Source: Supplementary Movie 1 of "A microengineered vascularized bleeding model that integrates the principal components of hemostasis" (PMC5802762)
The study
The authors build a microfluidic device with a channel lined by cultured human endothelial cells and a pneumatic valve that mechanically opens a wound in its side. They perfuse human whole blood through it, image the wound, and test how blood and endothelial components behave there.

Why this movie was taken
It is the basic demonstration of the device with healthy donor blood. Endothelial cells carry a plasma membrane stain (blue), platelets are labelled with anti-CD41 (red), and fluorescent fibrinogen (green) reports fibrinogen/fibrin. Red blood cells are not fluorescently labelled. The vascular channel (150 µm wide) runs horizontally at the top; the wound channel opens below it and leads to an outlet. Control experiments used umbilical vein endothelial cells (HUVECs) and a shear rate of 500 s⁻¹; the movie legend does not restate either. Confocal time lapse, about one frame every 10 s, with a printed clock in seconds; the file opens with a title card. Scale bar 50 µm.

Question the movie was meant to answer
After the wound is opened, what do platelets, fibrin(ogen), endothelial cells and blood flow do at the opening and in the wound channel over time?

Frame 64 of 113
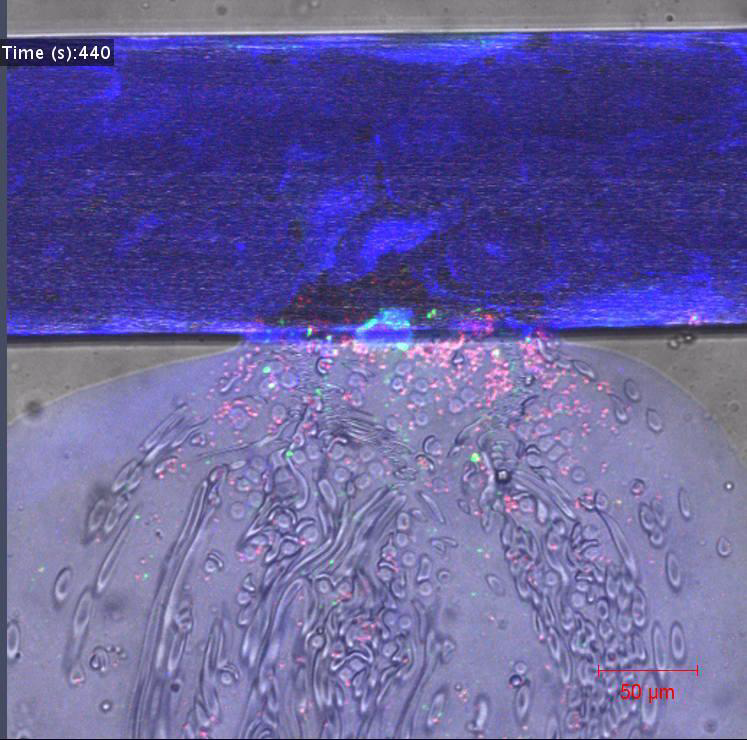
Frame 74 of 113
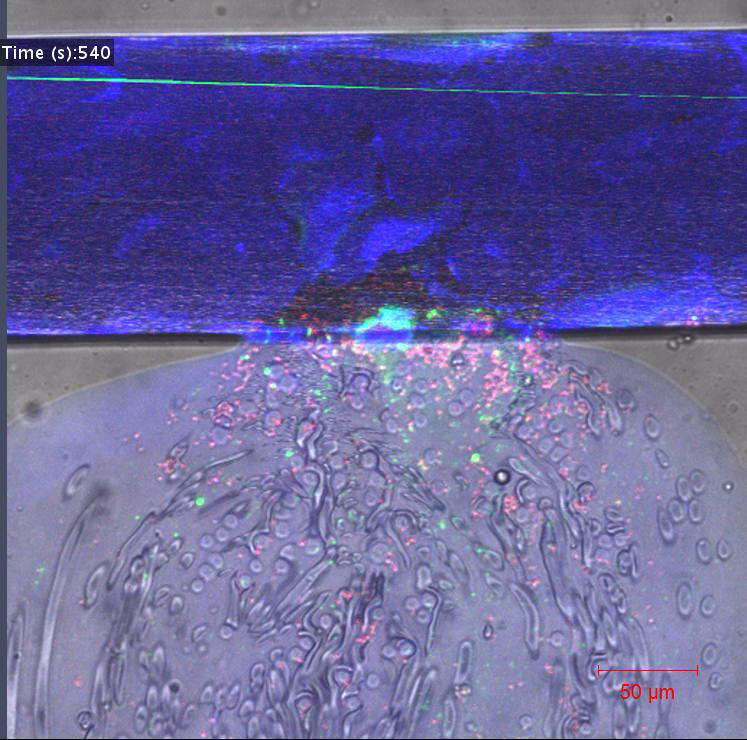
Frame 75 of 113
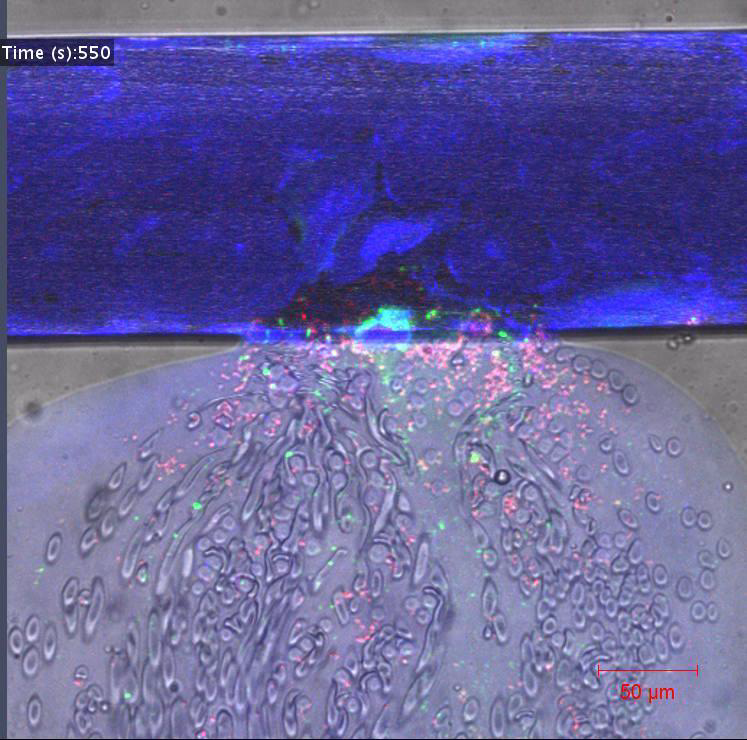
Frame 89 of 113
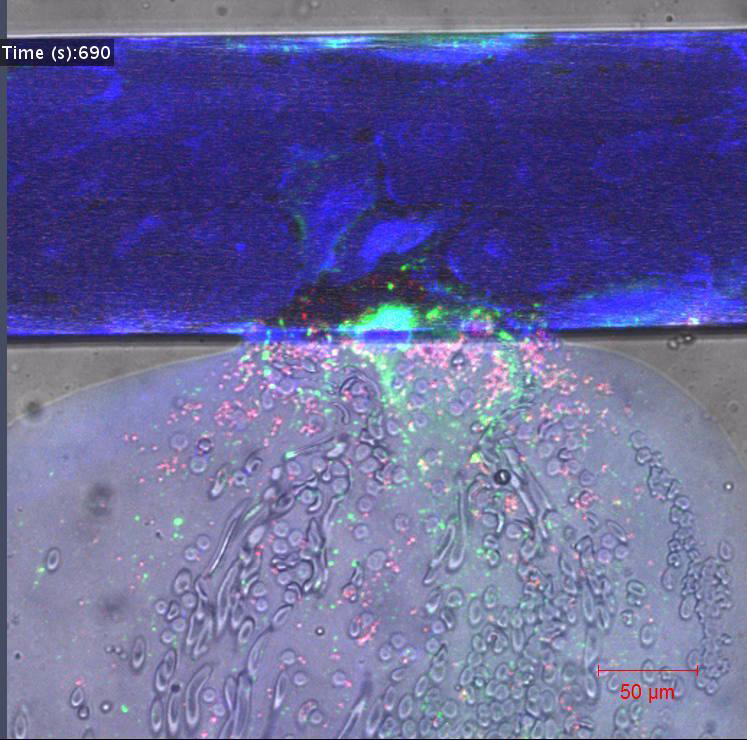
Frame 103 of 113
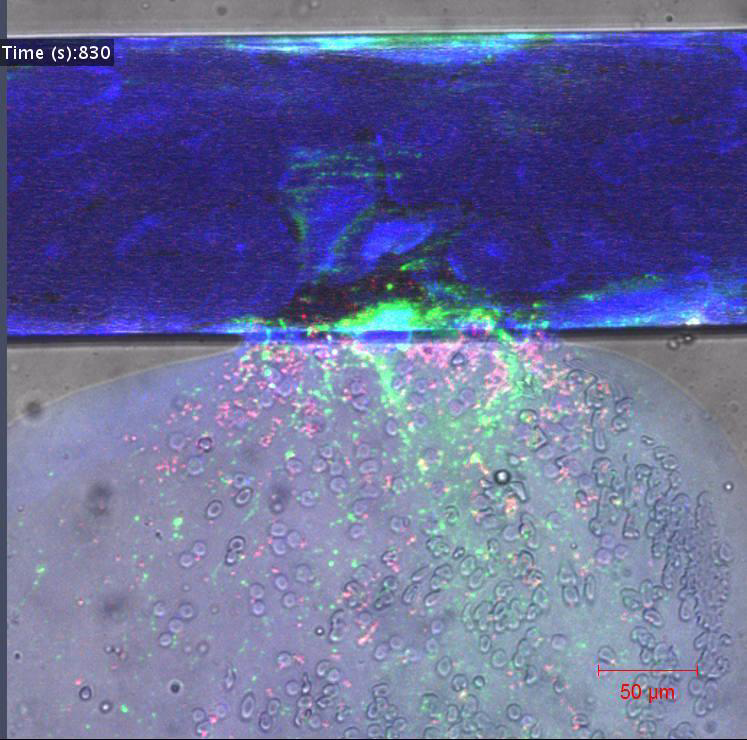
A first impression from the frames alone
Fibrinogen builds on the opposite wall in a patch that mirrors the wound mouth. Seen: faint specks appear by about 320-440 s and grow into a continuous bright band. Its brightest part spans roughly the same stretch of vessel as the mouth, about 150 µm across the lumen, and weaker signal extends downstream. Known: in fast laminar flow, thrombin or tissue factor released at the wound would be swept downstream before crossing the lumen. Inference: the opposite endothelium probably started coagulation itself, because valve actuation strained it, because the outflow changed its shear, or because it was activated beforehand. Almost no CD41 signal accompanies the band, so this looks like platelet-poor deposition.

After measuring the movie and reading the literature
Fibrin(ogen) also builds opposite the wound
In one vessel of this bleeding chip, labelled clotting protein built up almost without platelets on the wall facing the wound, where the cell lining appeared to shift when the wound opened; whether that shift caused the build-up is untested.

The observation is real in this one vessel. Labelled fibrin(ogen) builds on the wall facing the wound, about 139 µm long at half-maximum against a mouth of about 163 µm, with a weak downstream tail and almost nothing upstream. It rises above noise at 280 s, with the mouth (290 s), and carries almost no CD41 signal. Display gain and drift are excluded. The mirror is a late state: the band starts opposite the downstream half and fills upstream.

The cause is not shown. No movie has an unwounded vessel, a thrombin block, or a damage stain that is clear on the facing wall. The best-supported reading, at 0.4, is that opening the wound disturbs the facing endothelium. In Movie 1 the endothelial stain just inside the facing wall rises by 29.8 in the wound span, against 1.6 upstream and 4.7 downstream, minutes before green. That change predicts the final green profile better than any of 69 circular shifts (rho 0.63), whereas the stain before opening does not (rho 0.27). Movie 6 shows phosphatidylserine-exposing cells crossing the floor nearly to the facing wall.

Evidence against is substantial. The same shift was sought in Movies 6 and 9 and was not clearly found: 1 of 3. The authors' simulation lowers the floor over only about two thirds of the width, short of the facing wall. The correlation is weaker at some other depths. A focus change could mimic the shift.

Repeats are partial. Some facing-wall deposit overlaps the wound span in 5 of 5 other movies by eye. But span-confined fibrin(ogen) appears in 0 of the 2 others with the label, both FVIII-deficient. Platelets on the facing wall do peak opposite the wound in Movies 3 and 9, so facing-wall deposition recurs, while 'platelet-poor' does not. Patchy and downstream deposits in Fig 5f and Supp Fig 4 keep pre-existing activation as the main rival. Supp Fig 5, with a fibrin-specific antibody, shows little opposite, so part of the band may be bound fibrinogen.

The paper displays the band in Fig 1e without comment, and its passages place injury at the wound. Two later papers using the model, read by keyword, do not discuss it. Injured endothelium as a clotting surface is already the paper's own conclusion; what remains is where else it may happen. The value is practical: whole-field fibrin(ogen) measures could include off-wound deposits. Operating the valve without blood and staining both walls would decide it.

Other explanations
(a) Pre-existing weak or activated endothelium there: 0.25. For: patchy or downstream-spread deposits in Movies 2, 8, 9, Fig 5f and Supp Fig 4. Against: low upstream signal in Movie 1; pre-opening stain does not predict the band. (b) Altered flow at the facing wall: 0.15. For: downstream-first growth. Against: growth continues as bleeding slows; simulated streamlines near the facing wall look almost straight; wall shear there not measured. (c) Passive binding of labelled fibrinogen to disturbed cells or matrix: 0.1; the label cannot separate fibrinogen from fibrin, and fibrin-specific Supp Fig 5 shows little opposite. Sparse signal in two FVIII-deficient vessels argues mildly against. (d) Thrombin or activated material from the wound: 0.07; flow should clear it before diffusion crosses 150 µm (inference), but downstream-first growth leaves room. (e) Optical or display artefact: 0.03.

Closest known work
Nearest opened: PMC5802762 itself, injured endothelium as the main clotting surface at the wound; left as new: a facing-wall deposit, shown in Fig 1e but not discussed, and the local lining shift before it (one vessel). PMC9412763 (opened, keyword passages): same kind of bleeding model with fibrinogen label, injury site only in passages read. PMC13440824 (opened, keyword passages): same model, no facing-wall passage found. Abstract only: PMC10231982, platelet-independent fibrin on injured endothelium through scramblases, laser injury; PMC13738708 (preprint), injury calcium wave spreads about 197 µm, uncoupled from PS exposure; PMC13671985, same kind of model, C1q.

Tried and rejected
Gain or drift: rejected. Band matches the mouth from the start: rejected, it begins downstream. Wound first, facing wall later: rejected, onsets 10 s apart. Platelet-poor as a rule: rejected, Movies 3, 6, 9 carry platelets there. Lining shift as a rule: not reproduced in Movies 6 and 9. Span-confined fibrin(ogen) as a rule: 0 of 2. My earlier naive Spearman 0.74 included the dark clock-label region; excluding it and using the stain change gives 0.63. My earlier reading that the simulated patch spans the lumen is withdrawn. Movie 8's legend calls mAb 2-76 a vWF antibody, the text an anti-FVIII antibody; I followed the text.

